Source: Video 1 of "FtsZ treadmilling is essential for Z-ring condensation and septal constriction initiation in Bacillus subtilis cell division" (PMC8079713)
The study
FtsZ, a tubulin homologue, forms short treadmilling filaments that assemble at mid-cell as the Z-ring, where the cell builds a dividing wall (septum). The authors use live microscopy, nanofabricated cell holders and microfluidics to ask what FtsZ treadmilling does at different stages of division.

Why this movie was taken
It is part of the basic description of FtsZ organisation in untreated cells, before any inhibitor or mutant is tested. The strain is SH130: FtsZ-GFP expressed from the native locus at near wild-type level, in a background lacking hag (no flagellar motility). Single greyscale panel; brightness reports FtsZ-GFP, both at mid-cell and in the cytoplasm. The rod-shaped cells are in slow growth conditions (CDM medium, 30 °C), imaged by ring-HiLO fluorescence with 1 s exposure, one frame per minute. The printed clock runs from 0 to 179 min. Scale bar 1 µm.

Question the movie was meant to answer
How is FtsZ arranged in the cell over time, and how do the shape, width and brightness of its mid-cell structures change as cells grow and divide?

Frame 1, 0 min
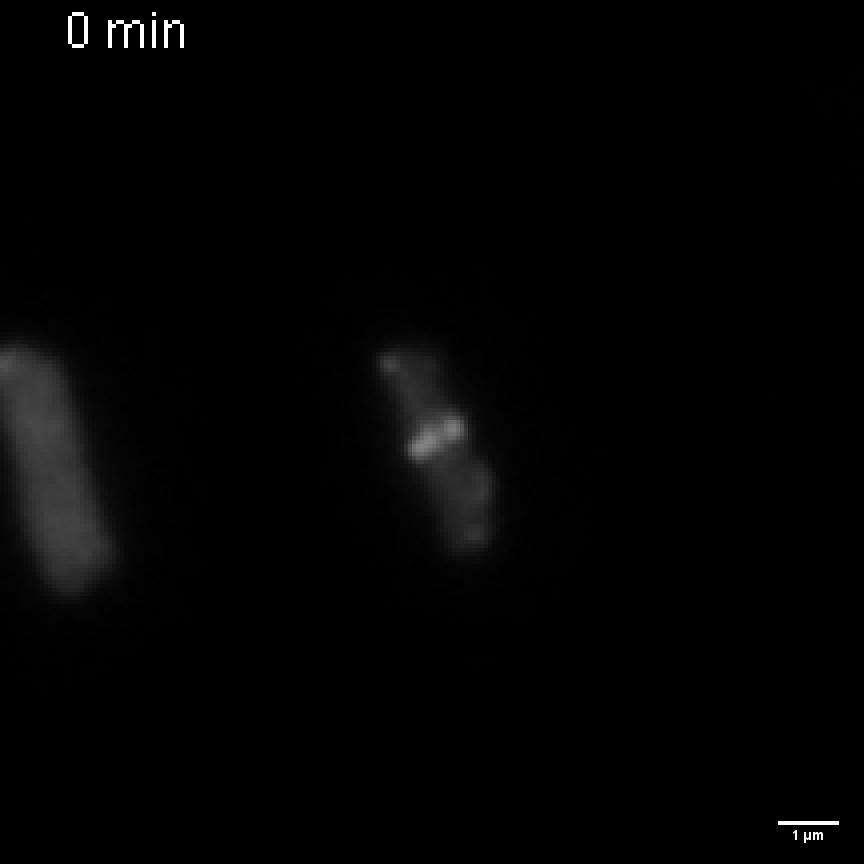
Each *B. subtilis* rod must build a septum at its middle, and FtsZ marks and organises that site. FtsZ binds GTP and polymerises into short filaments, which treadmill by adding subunits at one end and losing them at the other. From other work, FtsA and SepF tether these filaments to the membrane, while the Min system and nucleoid occlusion disfavour assembly near the poles and over the chromosomes. Filaments therefore gather at mid-cell, condense into a Z-ring and recruit the enzymes that synthesise septal wall. FtsZ-GFP reports both this polymer and the cytoplasmic pool; the movie follows how FtsZ moves between them through growth and division. With one-second exposures a minute apart, it shows ring remodelling, not individual treadmilling steps.

The central cell, about 3.5 µm long, has already committed much of its FtsZ to a compact band near mid-cell. The band spans nearly the full cell width and is unevenly bright, so filaments are probably clustered around the ring; no clear constriction is visible. Weak foci at one pole and along the flank may be small filament assemblies outside the ring. The neighbouring cell has no ring and a brighter, nearly uniform cytoplasm, so its FtsZ appears largely unassembled, perhaps because that cell is physiologically compromised.

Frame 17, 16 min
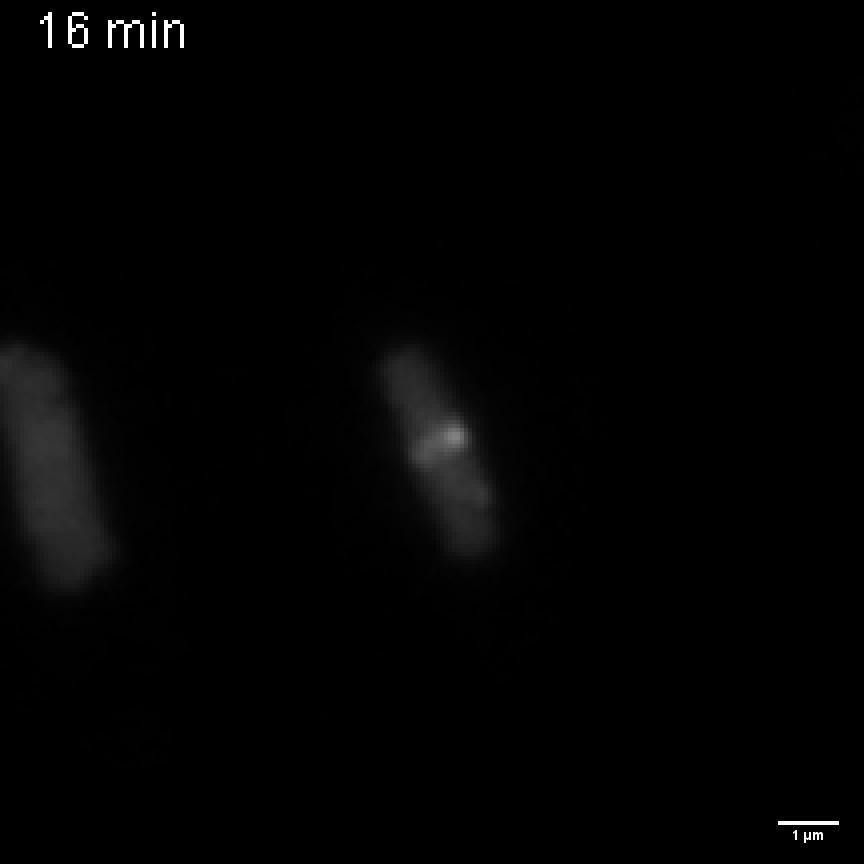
FtsZ holds its place at mid-cell while its filaments there keep rearranging, so the division site is stable although the polymer is not. At 3 min the band splays into a wedge along one flank; at 4 min a strand joins it to the focus in one cell half, and by 8 min it is a cleaner, slightly bowed band across the cell. FtsZ then becomes concentrated toward the opposite flank from 9 min, brightest at 10 to 12 min, leaving one weaker cluster and a fainter arc at 16 min. The focus is gone by 8 min; its filaments may have disassembled or joined the band. A weak flank patch persists or re-forms in the other half.

Such reshaping suggests filaments still loosely bundled by crosslinkers, so the ring is probably immature. Treadmilling turnover would allow this, but slight tilt or focus changes could exaggerate the asymmetry. The cell's cytoplasmic signal stays level, so bleaching alone does not explain the later dimming of the cluster; redistribution or loss of polymer is more likely. The ringless neighbour fades by less than a tenth up to 15 min, then loses nearly a quarter of its signal in the last minute, too sudden for bleaching. The central cell barely lengthens and does not visibly constrict.

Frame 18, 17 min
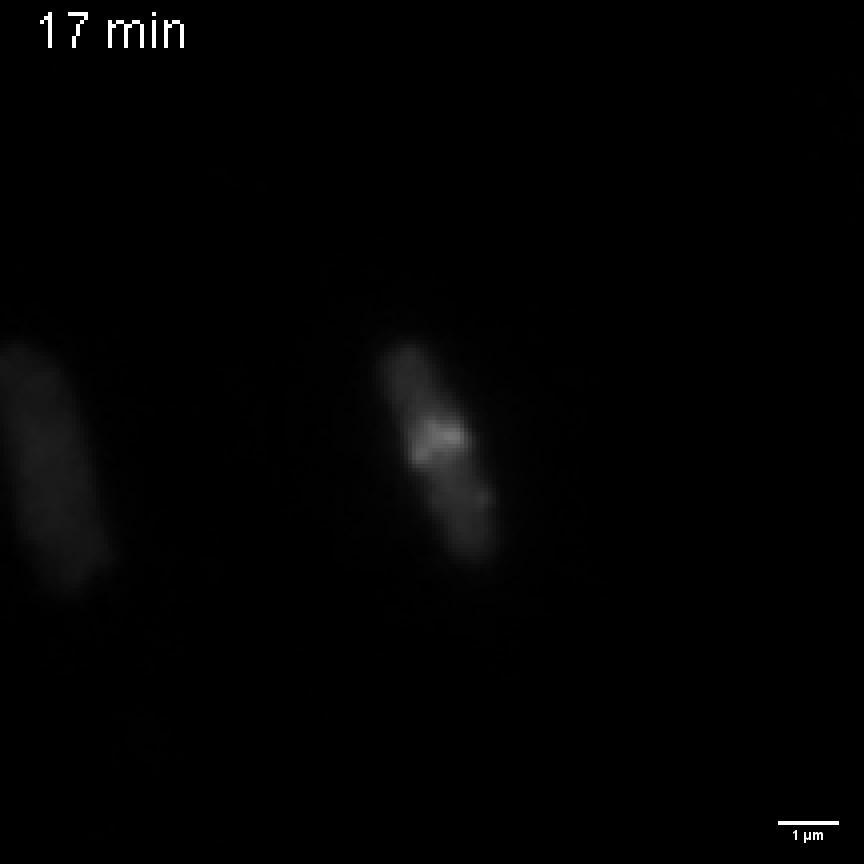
FtsZ polymer at mid-cell redistributes within a minute. The single bright cluster at one flank gives way to a broader, roughly forked band with signal more evenly shared between the two sides. Filaments probably spread or reassembled around the circumference and slightly along the cell axis, which fits a loosely bundled, immature ring. A small change in tilt or focus could contribute to the apparent widening. The weak flank patch remains in one cell half, and the cell neither lengthens nor constricts visibly.

The ringless neighbour loses about half of its remaining diffuse FtsZ-GFP signal in this one interval while keeping its outline, continuing the drop that began a minute earlier. The central cell's cytoplasm does not change, so neither bleaching nor dimmer illumination across the field explains the loss. Leakage through a damaged envelope is probable and would fit a compromised cell, though this marker does not show the envelope itself.

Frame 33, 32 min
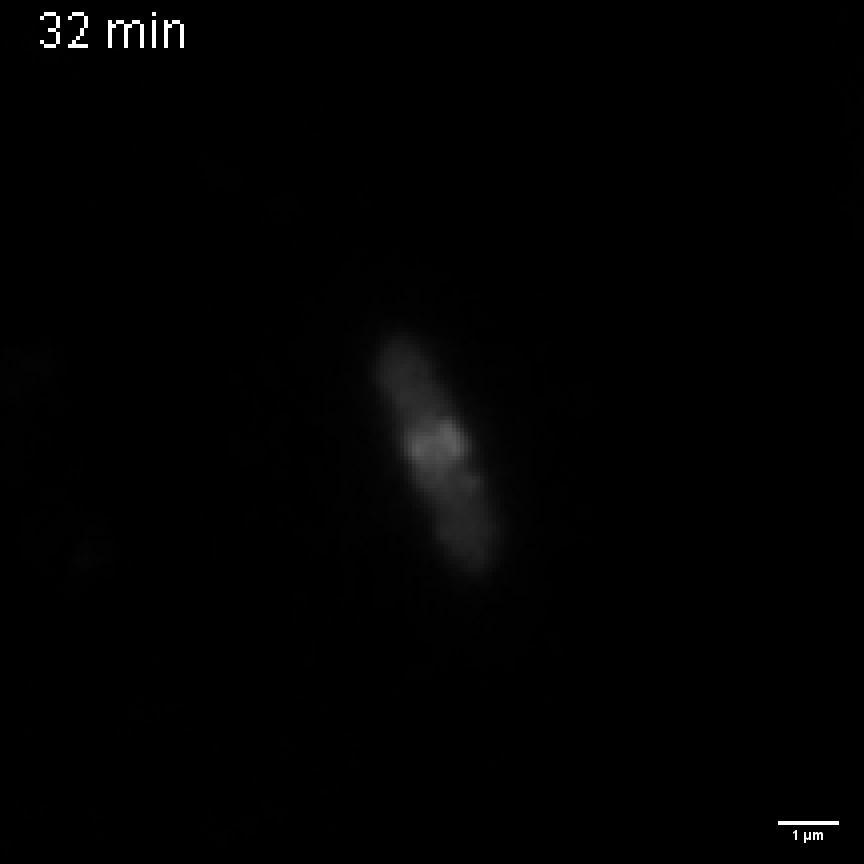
FtsZ stays confined to mid-cell but has not settled into a tight ring. Its filaments pass through a cluster with a fainter arc at 20 min, a broad patch at 22 min, a wedge at 24 min, a patch stretched along the cell axis at 27 min and an angled, V-like figure at 30 min, before shortening into a broad band by 32 min. This back-and-forth suggests that turnover is repeatedly rebuilding oblique, loosely bundled filaments, with no steady condensation yet. Meanwhile the cell lengthens by roughly a tenth, without clear constriction, so elongation continues while the division site matures.

The ringless neighbour loses nearly all its diffuse FtsZ-GFP by about 24 min, leaving faint traces near its ends. The central cell keeps its cytoplasmic signal, so bleaching or uneven illumination is now an unlikely main cause. Envelope failure with protein leaking out is more probable, although this marker cannot show lysis directly.

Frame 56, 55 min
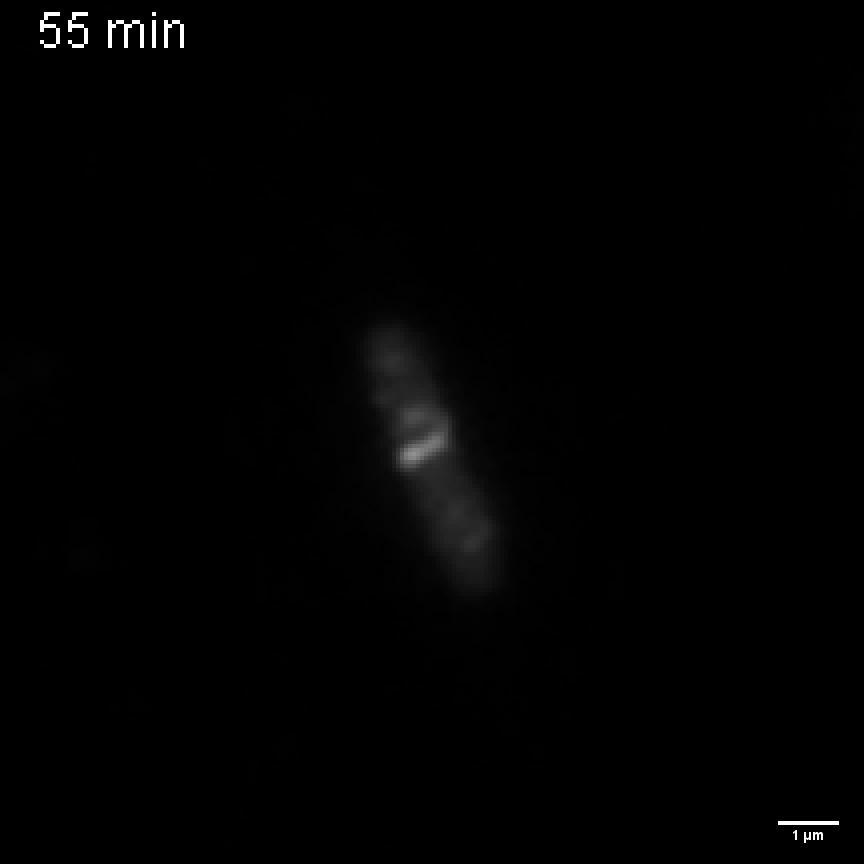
FtsZ at mid-cell now condenses from a loose patch into a narrow Z-ring, but not in one step. The patch is still broad at 36 min, narrows to a slightly bowed band by 40 min, splays again at 41 min, and forks once more at 46 min before it is a sharp, nearly straight bar across the cell by 47 min. It keeps this form at 51 min and is brighter at 55 min, so the earlier back-and-forth has given way to a more persistent ring. Filaments have probably been aligned around the circumference and drawn together by lateral crosslinking. In other work, SepF aligns FtsZ polymers and also anchors them to the membrane (PMC5717166); treadmilling could let filaments realign as they turn over.

Condensation is not complete: at 55 min a fainter loop joins the ring at one flank, perhaps filaments being captured or splaying away. Weak, changing patches in both cell halves suggest transient assemblies outside the ring. The cell lengthens by about 14%, from roughly 3.9 to 4.5 µm. The ring still spans its full width, so constriction is not yet evident.

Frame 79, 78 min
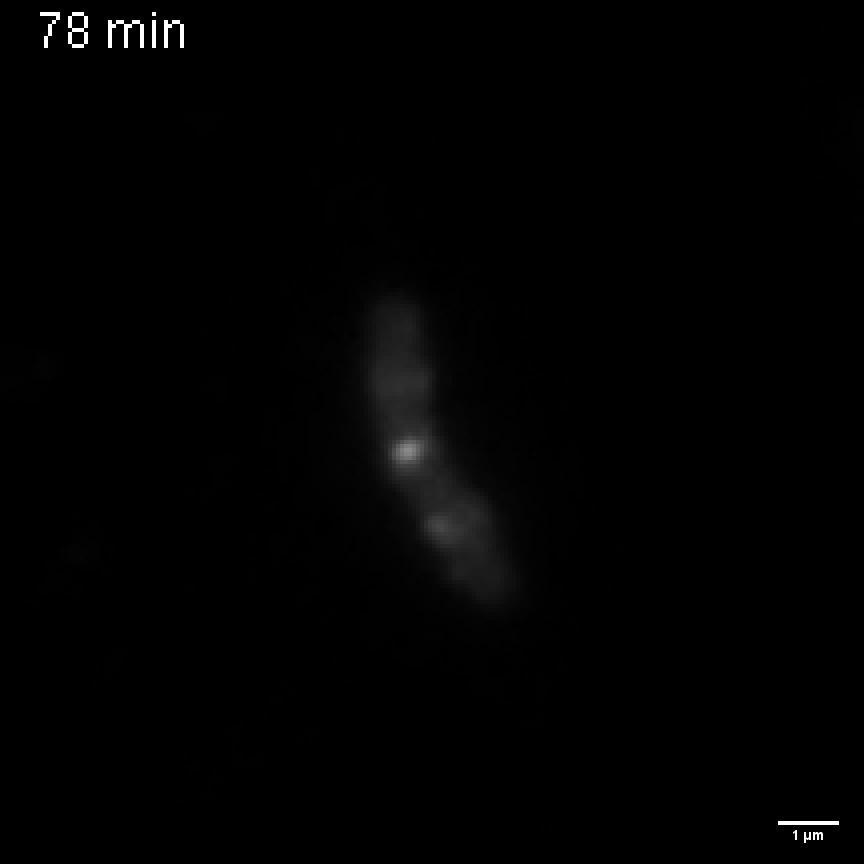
The cell now divides: the condensed Z-ring closes inward, then begins to come apart. FtsZ loses its side loop by 59 min, leaving a clean full-width bar of about 0.75 to 0.8 µm. The bar starts to shorten at about 60 min, reaches about 0.5 µm and its brightest, most compact state by 74 min, and is a dimmer spot at 78 min. Synthases are probably building septal wall behind the ring. The total FtsZ in the ring stays roughly level until about 70 min while the ring shrinks and its peak brightens, which supports polymer crowding onto a smaller circumference; it then falls by nearly half by 78 min, which suggests disassembly as the septum nears closure. The outline need not pinch much, since *B. subtilis* builds a cross-wall inside the rod. The kink at the old ring by 78 min hints that the halves are separating, but GFP cannot prove closure.

FtsZ is already assembling at the future division site of one daughter, as a faint band at 66 min, a broad patch at 70, a thin bar at 74 to 76 and a flank focus at 78. A fainter broad zone appears in the other. Released subunits may feed these immature assemblies, although the first band precedes the ring's dimming. Growth continues meanwhile.

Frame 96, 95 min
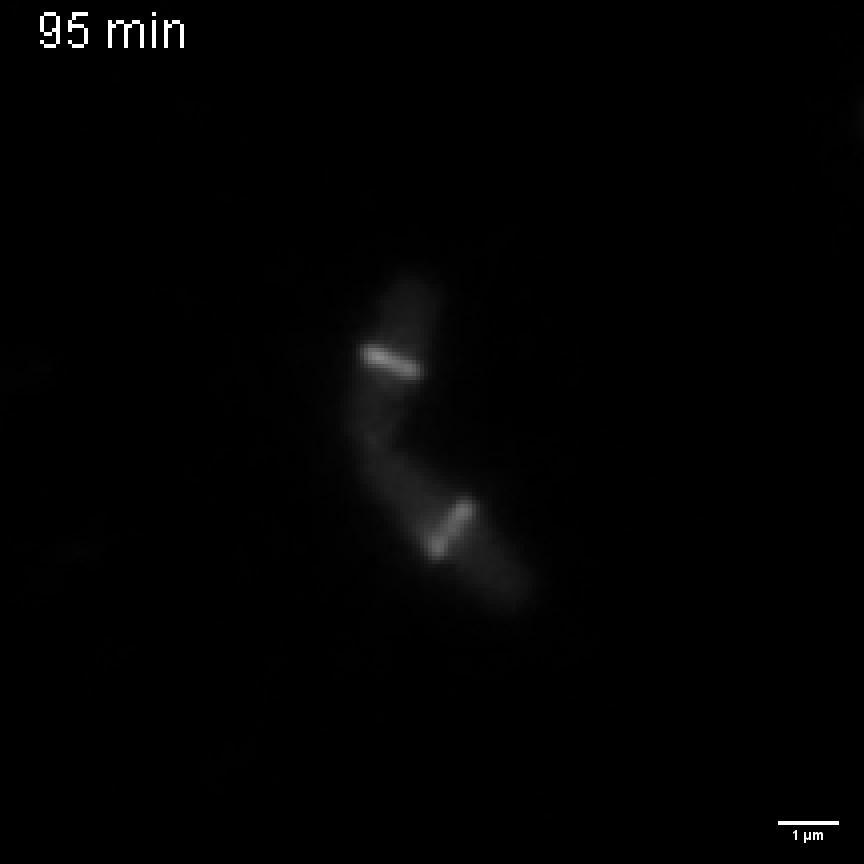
FtsZ leaves the old division site and builds a new Z-ring in each daughter, handing over from one division to the next. The remnant at the old septum weakens by 81 min, gives way to faint patches on the neighbouring new poles at 84 to 86 min and is almost gone by 89 min. In other work, wild-type rings likewise linger briefly at new poles until Min disassembles them, and that loss coincides with rapid accumulation at the next mid-cell (PMC7078482); Min probably acts here too.

The daughter that started first passes through skewed and wedge-shaped bands before forming a narrow bar at 89 to 90 min, but her filaments keep splaying: a side loop appears at 91 min, a patch beside the ring at 93 min, and the bar is still uneven at 95 min. Her sister goes from a broad patch to a bar with a side loop at 89 min and a sharp ring by 95 min, overtaking her despite the later start. Diffuse signal falls slightly as both rings sharpen, which supports recycling of released and cytoplasmic subunits, though bleaching may contribute. Both rings span the full cell width, so neither visibly constricts. The kink deepens, but the daughters stay joined.

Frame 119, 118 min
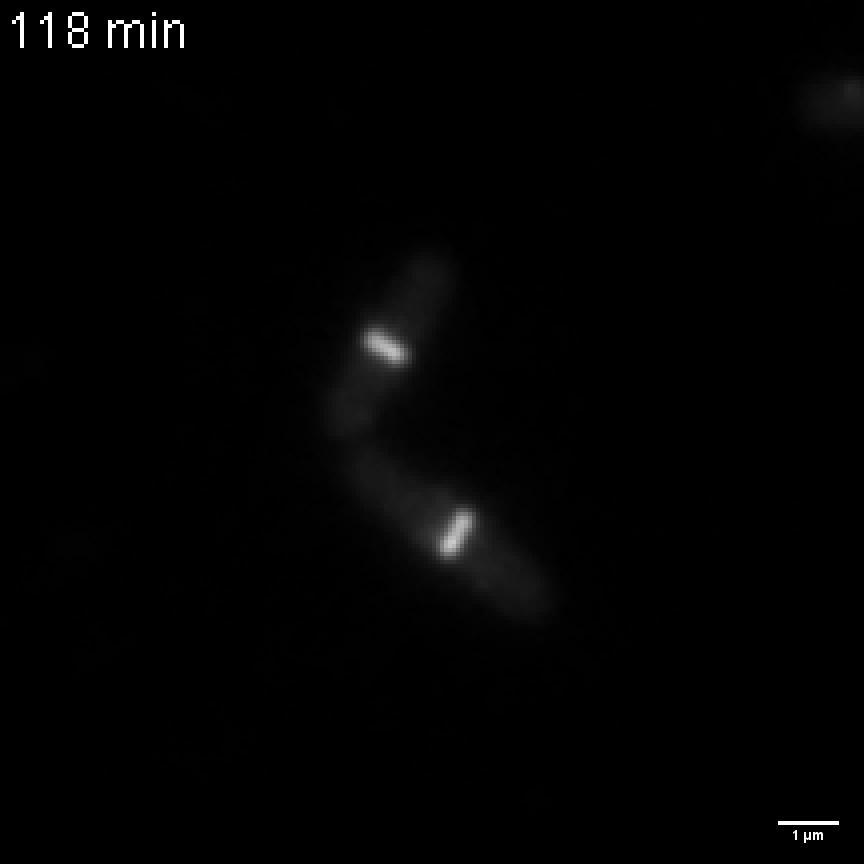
Both daughters complete their Z-rings and begin to constrict, on nearly the same schedule. FtsZ in one ring still splays along one flank at 97 and 100 min, then is drawn into a narrow bar by about 101 min. That ring gains FtsZ while still nearly full width, so crowding onto a smaller circumference cannot be the whole cause of its brightening; added subunits probably contribute, since the bar is already about as narrow as the microscope can show. The sister's ring begins to shorten at about 105 min and this one at about 107 min, from roughly 0.9 to 1 µm to about 0.7 to 0.75 µm at 118 min, with further brightening. The lag between a sharp ring and constriction is about 10 min in the sister and only 6 to 7 min here, against about 13 min in the mother, so it is not a fixed interval. Septal synthases are probably now building wall behind each ring, although GFP shows only the FtsZ.

The daughters keep elongating. The bend and dark gap at their shared poles deepen, consistent with wall hydrolases splitting the old septum, and no FtsZ ring re-forms there.

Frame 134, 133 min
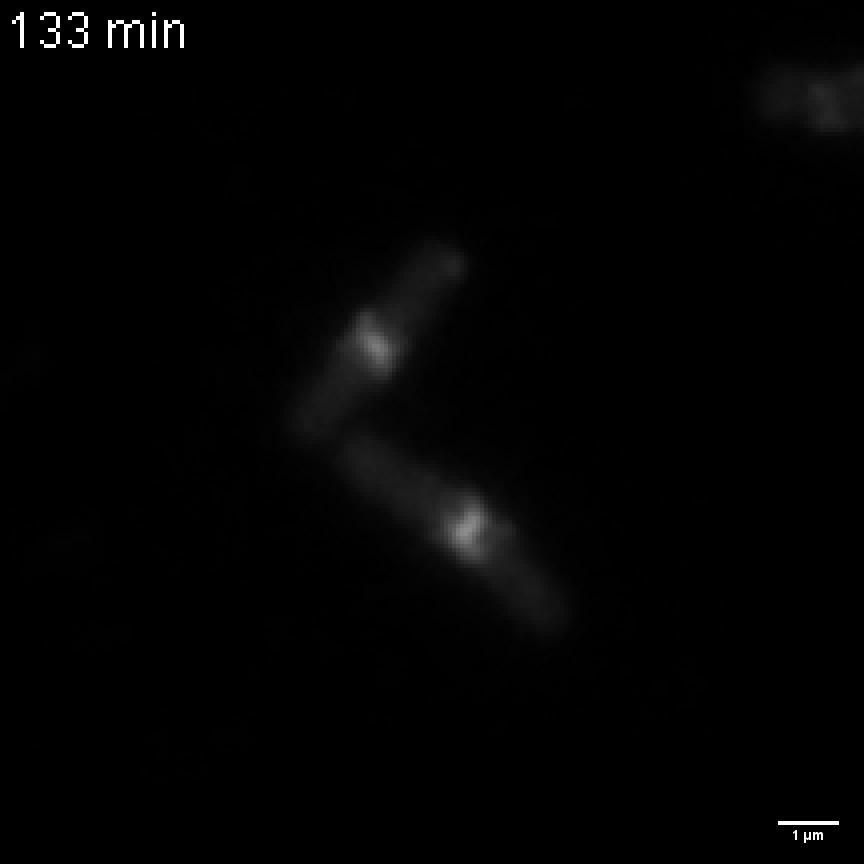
Both daughters close their Z-rings inward, then abruptly lose the compact FtsZ structure. From 118 to 128 min each ring shortens from about 0.7 to 0.75 µm to a bright spot or stub of roughly 0.45 to 0.5 µm, close to 0.02 µm per minute, much as the mother's did. Filaments probably crowd onto a shrinking circumference as septal wall advances; after about 123 min the total FtsZ in each ring also starts to fall although the spot stays bright, so polymer is already leaving.

FtsZ in one daughter begins to spread at 131 to 132 min and in her sister about a minute later, becoming dimmer, ragged patches that reach across the cell and along its axis. Filaments are probably disassembling or detaching from the septal edge, with some polymer re-forming on the adjacent membrane, much like the mother's faint patches beside her old septum. The cells' total FtsZ-GFP signal does not drop, which favours redistribution over bleaching or loss of focus. A shared physiological disturbance remains possible because the two switches nearly coincide; closure is unproven.

Faint foci appear briefly at the poles, but neither daughter has clear new rings in its halves, unlike the mother, whose next assembly began before her ring dimmed.

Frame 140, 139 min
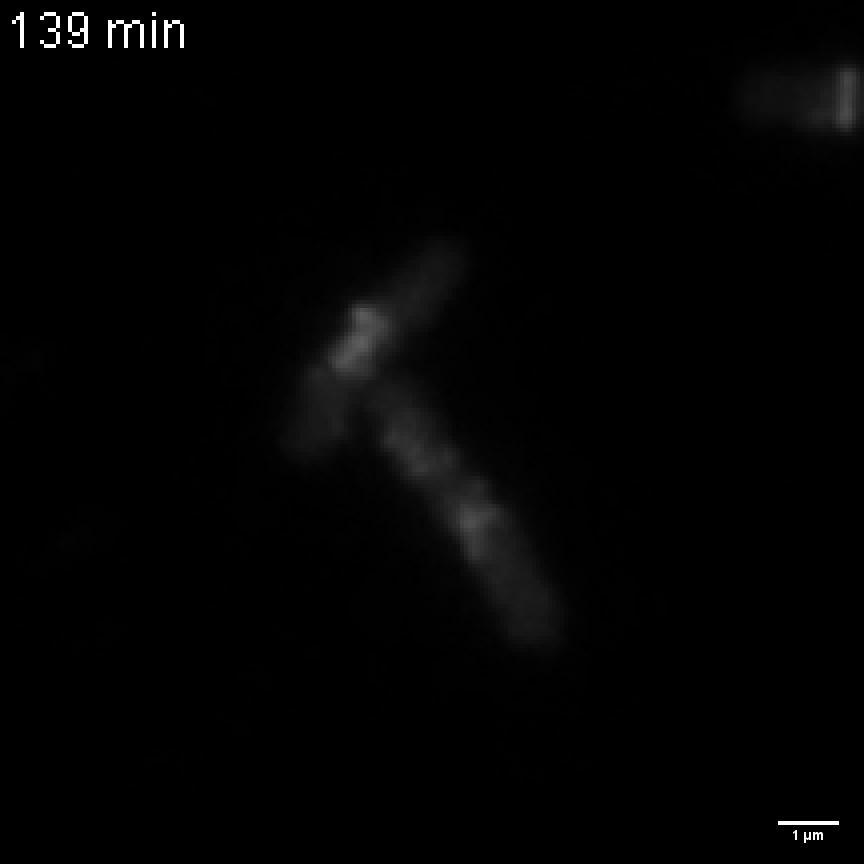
The daughters' FtsZ keeps dispersing from the old rings, but differently in each cell. In the longer daughter, the mid-cell cluster breaks into oblique strands that reach one half by 135 to 136 min, then fade there as zigzag patches appear in the other half; by 139 min only a dim focus marks the site. Released subunits are probably assembling as short-lived filaments on the membrane of each half, an early search for the next sites, with no new ring yet. In her sister, FtsZ stays near the septum and splits into roughly paired bands at 136 to 137 min, perhaps polymer on both sides of the cross-wall, before stretching along the axis.

The total signal of the daughters stays level throughout, so their FtsZ is being redistributed and not lost. A third cell at the field edge gathers loose patches into a sharp, full-width band by 138 to 139 min. Its sharpness shows that compact rings would still be resolved, though one or two frames do not make that band a mature ring. The longer daughter's inner pole also slides past her sister's, so the mother's division has probably ended in separation.

